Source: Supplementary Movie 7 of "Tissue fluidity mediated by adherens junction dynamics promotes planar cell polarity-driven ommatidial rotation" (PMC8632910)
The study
The authors film the developing pupal eye of living Drosophila, in which clusters of photoreceptor cells rotate among interommatidial cells, and test what the kinase Nemo (nmo) does to cell junctions and tissue mechanics, comparing control, loss-of-function and gain-of-function animals.

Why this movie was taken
It belongs to the laser experiments on junctions. The sources disagree on which one: the supplementary list calls Movie 7 laser ablation of one junction between interommatidial cells (control and nmo loss of function), while the main text cites Movies 5-7 for photobleaching of E-cadherin (FRAP). Only one panel is visible, and genotype and target junction are not labelled. The grey signal is most likely E-cadherin::GFP, marking adherens junctions, so cell outlines are bright. The printed clock runs from 00:00 to 05:40, probably min:sec, over 35 frames (about 10 s apart). No scale bar.

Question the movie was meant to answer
After a laser is aimed at a junction, what happens over time to that junction's signal and length, and to the neighbouring cells and junctions?

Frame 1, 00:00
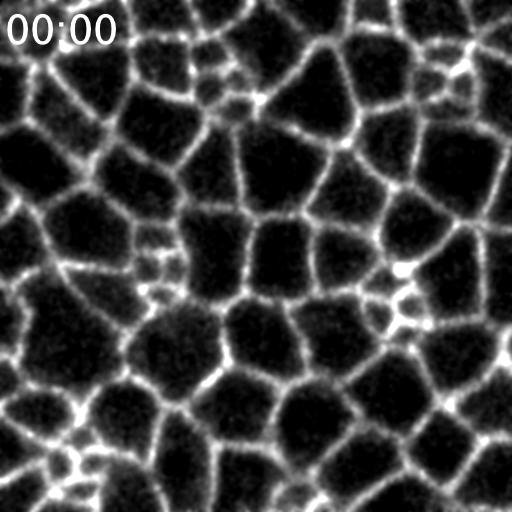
This is the apical junction network of a living pupal eye epithelium, where E-cadherin (the probable label) joins neighbouring cells and couples their actomyosin cortices. The tight groups of four small cells are ommatidial clusters, probably the cone cells that cap the photoreceptors. The larger polygons around them are mostly interommatidial cells. As a cluster rotates, these neighbours must yield, so each junction has to hold tension yet still remodel, with E-cadherin delivered, removed and exchanged. The study asks how Nemo tunes those properties.

The laser will test one of two things. Cutting a junction under tension should make its end vertices spring apart within seconds, and the recoil would reflect tension balanced against drag. Bleaching should dim the E-cadherin while the vertices stay put, with recovery reporting its turnover.

At this moment the sheet looks intact: outlines are continuous, with no obvious gap or bleached segment, so this serves as a baseline. Many interommatidial contacts are fairly straight, consistent with tension, although a still image cannot measure it. E-cadherin is uneven, with dense accumulations at several vertices and inside some clusters, most strikingly the one near the right side. Neither the genotype nor the target junction can be told yet.

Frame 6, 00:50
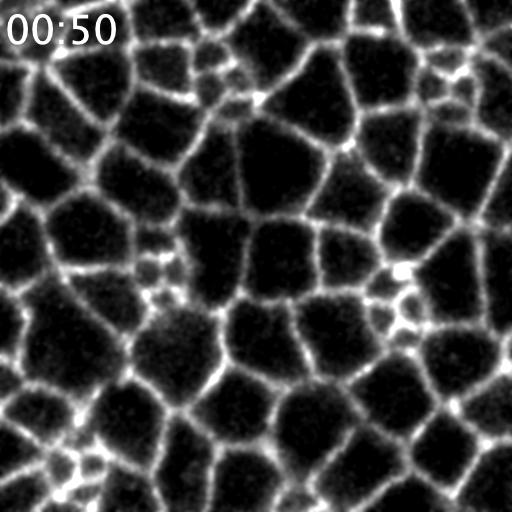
The epithelium stays mechanically continuous over these 50 s: neighbouring cells keep their contacts, no gap opens and no vertices spring apart. What changes is E-cadherin, and abruptly. Two interommatidial contacts that run end to end, starting just below the upper-middle cluster, hold their signal until 00:40 and then both fall to about half at 00:50. The vertex region joining them and the inner ends of the side borders meeting there dim too, while borders a cell away do not.

A loss this sudden, confined to one narrow strip crossing several cells, fits a laser bleaching the fluorophore. Removal of E-cadherin by the cells, or a focus shift, should not respect such a strip. The upper contact changes length by less than a tenth, so adhesion and tension probably persist. In the study's ablation recordings, a cut contact opens a visible gap within seconds. Signal recovery would now support bleaching, whereas separation of the ends would support ablation.

Elsewhere, the short contact joining the two large cells below the left-hand cluster shortens by about a fifth, probably ordinary cortical fluctuation.

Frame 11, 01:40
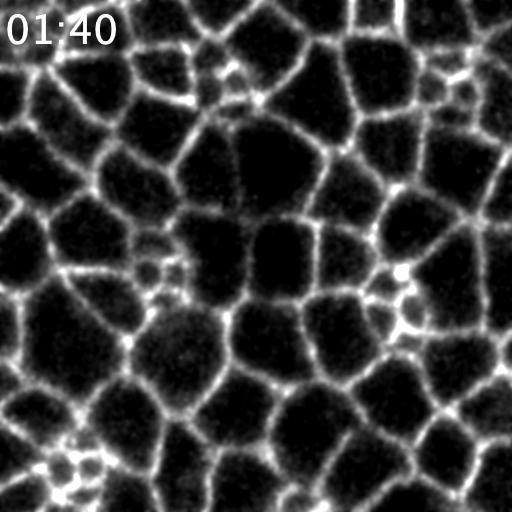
The two dimmed contacts show no mechanical release: the upper one stays within a few percent of its length and the interommatidial cells around the strip keep their neighbours. A severed contact under tension would normally have recoiled within seconds, so simple ablation now looks unlikely, though weak tension or high drag could hide a small opening.

E-cadherin falls further at first, to about a third of its starting signal on the upper contact and two fifths on the lower one at 01:00, so bleaching spans more than one frame. It then begins a slow return. By 01:40 the upper contact, still thin and broken, is near 40% and the lower one near 50%, relative to untouched borders. Little unbleached cadherin has arrived so far, which would fit cadherin clusters held by the actin cortex. In cultured pancreatic cancer cells, the mobile part of E-cadherin recovers with a half-time of about 40 s, but more than half stays immobile (PMC4728362).

Elsewhere the sheet keeps remodelling. One short contact at the lower corner of the lower-right cell flanking the strip loses about a third of its length after 01:00, without any neighbour exchange there.

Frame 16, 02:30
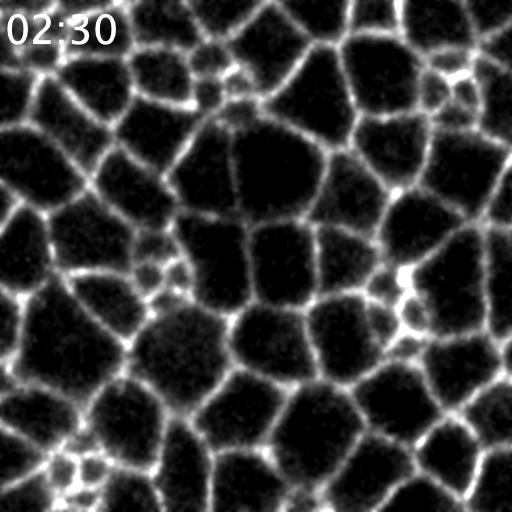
E-cadherin keeps returning, slowly and unevenly, to the bleached strip. The upper contact, thin and broken at 01:40, is a fairly continuous, beaded line by 02:30, yet on average it gains only a few percent; the lower contact reaches a little over half its starting signal. Both stay much fainter than untouched neighbours. No gap opens and the upper contact lengthens only gradually, so photobleaching with slow recovery is the better reading than ablation.

The return is not uniform. It is strongest in the upper half of the upper contact and around the vertices where the two contacts meet, while the stretch just below the upper contact's middle remains near a quarter. That pattern suggests some cadherin spreads in from less bleached membrane, with local exchange or vesicle delivery also possible.

Around the joining vertices, geometry contributes as well: the short border linking the upper and lower contacts shrinks by more than a third, drawing its two vertices together, which would concentrate whatever cadherin is there.

Below the right-hand cluster, a small interommatidial cell narrows its apex while its bowed outer border brightens, probably because contraction packs cadherin closer. The dense accumulation at the cluster persists.

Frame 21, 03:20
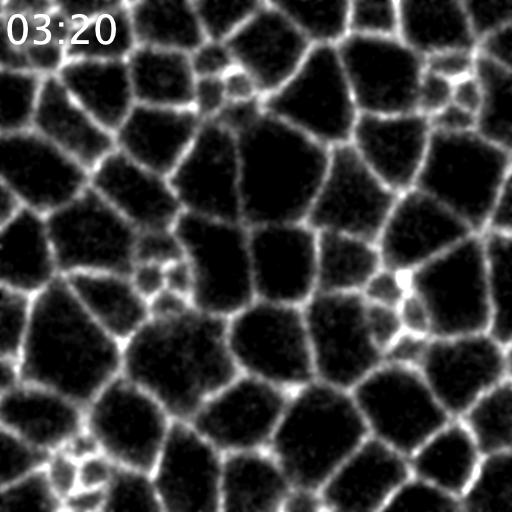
E-cadherin recovery on the bleached strip continues slowly. The upper contact rises to a little over half its starting signal, mostly late and with flicker, and the lower contact levels off near 55-60%. The upper contact is not even: its upper half and lower end have regained much more than the stretch just below its middle, which stays near 30%. No gap opens, which again favours bleaching over ablation. After more than two minutes the shortfall suggests a large slowly exchanging pool, although this movie cannot separate slow from immobile. In cultured cells, about half of the immobile E-cadherin is trapped rather than adhesive (PMC4728362), so not all of it need be in adhesion clusters.

Other interommatidial cells change shape modestly. The large cell below the left-hand cluster gains about 6% in apical area and bulges toward its lower-right neighbour as their shared vertex shifts. Below the right-hand cluster, the small cell reaches its narrowest, about 15% smaller than at the start, and its bowed outer border is at its brightest around 03:00. These movements probably reflect local force imbalance, as in the apical pulsing known from other epithelia, rather than a response to the laser. No neighbours are exchanged yet.

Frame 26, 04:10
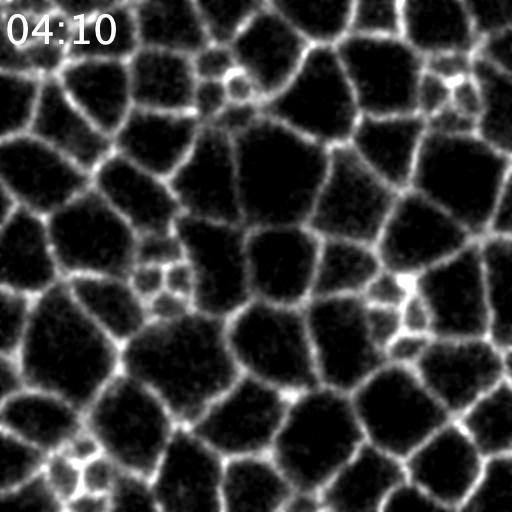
E-cadherin recovery has nearly stalled on the bleached strip. The lower contact makes no net gain, and the upper one gains slightly, to just under 60% of its starting signal, mainly in its upper half. Both stay continuous but far fainter than untouched borders, with no gap, so adhesion and force transmission seem intact. An early partial return followed by a stall fits a modest mobile pool that has largely exchanged and a larger pool held in place, though very slow exchange could look the same.

Elsewhere the sheet relaxes and contracts locally. The diffuse signal over the large cell below the left-hand cluster fades further, which argues against lasting apical accumulation of E-cadherin. Below the right-hand cluster, the small interommatidial cell that had narrowed widens its apex by about a quarter, and its bowed, cadherin-rich outer border straightens and dims. Probably its apical actomyosin relaxed or neighbours pulled harder, stretching that border and spreading its cadherin.

At this cell's upper corner, the very short contact it shared with the cell above disappears after 03:20, and four cells now meet at one vertex. Below the left-hand cluster, the short contact between the large cell and the cell beneath it also shrinks by nearly half. Both are possible steps toward neighbour exchange.

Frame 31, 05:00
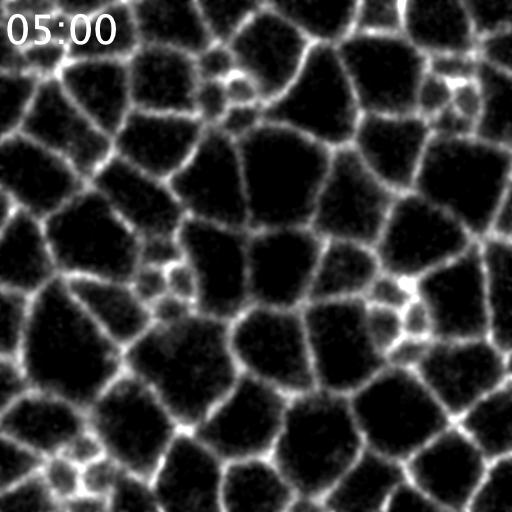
E-cadherin recovery on the bleached strip creeps up slightly: the upper contact reaches a little over 60% of its starting signal, while the lower contact does not gain. The rise is near the flicker and comes at the ends, since the stretch just below the upper contact's middle stays at about a third. A slowly exchanging pool, rather than a wholly fixed one, is a little more plausible for the upper contact. There is still no recoil.

Between the two bleached contacts, the short border linking their ends halves in length, so that its vertices almost merge into a four-way junction. Contractile actomyosin there, or pull from the flanking cells, could drive this. The bleached cells are therefore still remodelling their junctions, as expected if adhesion and force transmission survived. The four cells below the right-hand cluster still meet at a single vertex. By contrast, the contact joining the two large cells below the left-hand cluster hardly changes.

Near the upper-middle cluster, the border between the triangular interommatidial cell and its upper-left neighbour bows more deeply into the triangular cell, probably because its tension fell or pressure became unequal. Faint haze returns locally over the right-hand large cell beside the left cluster, consistent with apical movement through focus.

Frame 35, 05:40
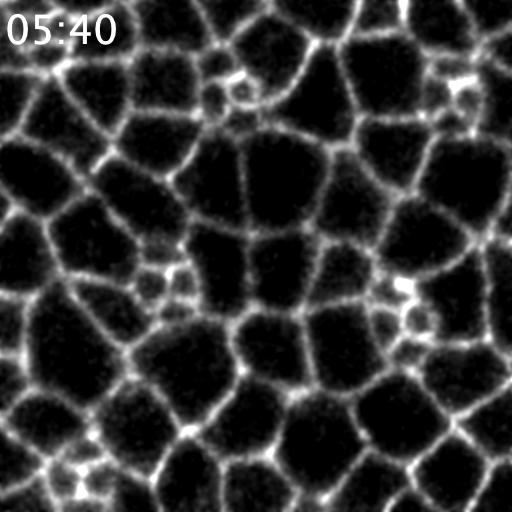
The epithelium ends the movie with E-cadherin only partly restored on the bleached strip. Both contacts sit near 60% of their starting signal once the fading of untouched borders is allowed for, with no gain beyond flicker over these 40 s. The stretch just below the upper contact's middle is still near 30%, while the ends of that contact have come back much further. Most of the bleached cadherin there is probably held in a slowly exchanging pool. No gap has opened, so the whole record fits photobleaching better than cutting. With no genotype label or matched control, it cannot reveal Nemo's effect.

Below the right-hand cluster, the four-cell vertex now resolves. A short new border appears between the two cells that had been kept apart, separating the small lower cell from the cell above it. This is a small neighbour exchange, and it shows interommatidial junctions rearranging within minutes; the new border is only about a tenth of a cell wide, so it could still reverse. The vertices joining the bleached contacts stay almost merged without exchanging.

The contact between the two large cells below the left-hand cluster changes by only about a tenth, within ordinary fluctuation. The haze over the right-hand large cell fades once more, consistent with transient apical movement through focus.

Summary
In the pupal eye, E-cadherin (the probable label) joins the ommatidial clusters and interommatidial cells into one sheet. Its junctions must carry actomyosin tension yet remodel so clusters can rotate. Until 00:40 the network was undisturbed. Between 00:40 and 01:00 two interommatidial contacts lying end to end below the upper-middle cluster, and the vertex region between them, lost 60–70% of their signal. Recovery began at once but was slow: relative to untouched borders, the lower contact rose from about 40% to nearly 60% by 03:00 and then stayed flat, and the upper rose from about a third to 60% by about 05:00. The cells never came apart, so bleached E-cadherin was probably replaced only in part. The shortfall suggests a large pool that exchanges slowly or is trapped at the cortex.

Meanwhile, interommatidial cells changed apical area by 10–30%, and several short contacts shrank toward four-way vertices. One small neighbour exchange took place below the right-hand cluster. I saw no consistent cluster rotation, which would need a longer record.

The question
The movie answers this partly. Both contacts' E-cadherin fell within about 20 s and regained roughly a third (lower) to two fifths (upper) of what was lost. Recovery was uneven: the ends of the upper contact came back much further than the stretch just below its middle. The lower contact kept its length; the upper lengthened gradually by 10–20%, similar to changes in untouched contacts and unlike recoil. The short border linking the two shrank until its vertices almost merged. This supports FRAP over ablation. In the study's ablation films a cut contact leaves an open gap, and a two-panel film matching the description of Movie 7 is a separate recording; bleaching along two adjacent boundaries matches the listed 10 µm FRAP experiment. Untouched borders fade by roughly a tenth, and with one strip and adjusted display these fractions are approximate. Without a genotype label or matched control, the movie says nothing about Nemo's effect.

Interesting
First, the border between the triangular interommatidial cell and the large cell to its upper left is only slightly curved at 00:00, fluctuates until about 04:30, then bows clearly into the triangular cell by 05:40. Its tension may have fallen, or pressure between the cells become unequal. I am fairly sure of the bend, not its cause. Imaging myosin and cutting straight and bowed borders would test this.

Second, a dense E-cadherin focus persists where the right-hand cluster meets its neighbours, while other clusters have weaker foci. It could be a stable anchor resisting or guiding rotation, or just overlapping membranes. Persistence is clear; function is a guess. Z-stacks, FRAP of the focus and longer imaging would help.

Third, below the right-hand cluster a small cell narrows until about 03:20 while its bowed border brightens, then widens as that border dims. Over the same period it loses its short contact with the cell above; four cells meet at one vertex from about 03:30, and a new border separates the original pair by 05:40. Pulsed contraction could drive the exchange, or the two may simply coincide. The exchange is visible, though at the limit of resolution; its cause is a guess. Myosin imaging over many such vertices would test the link.

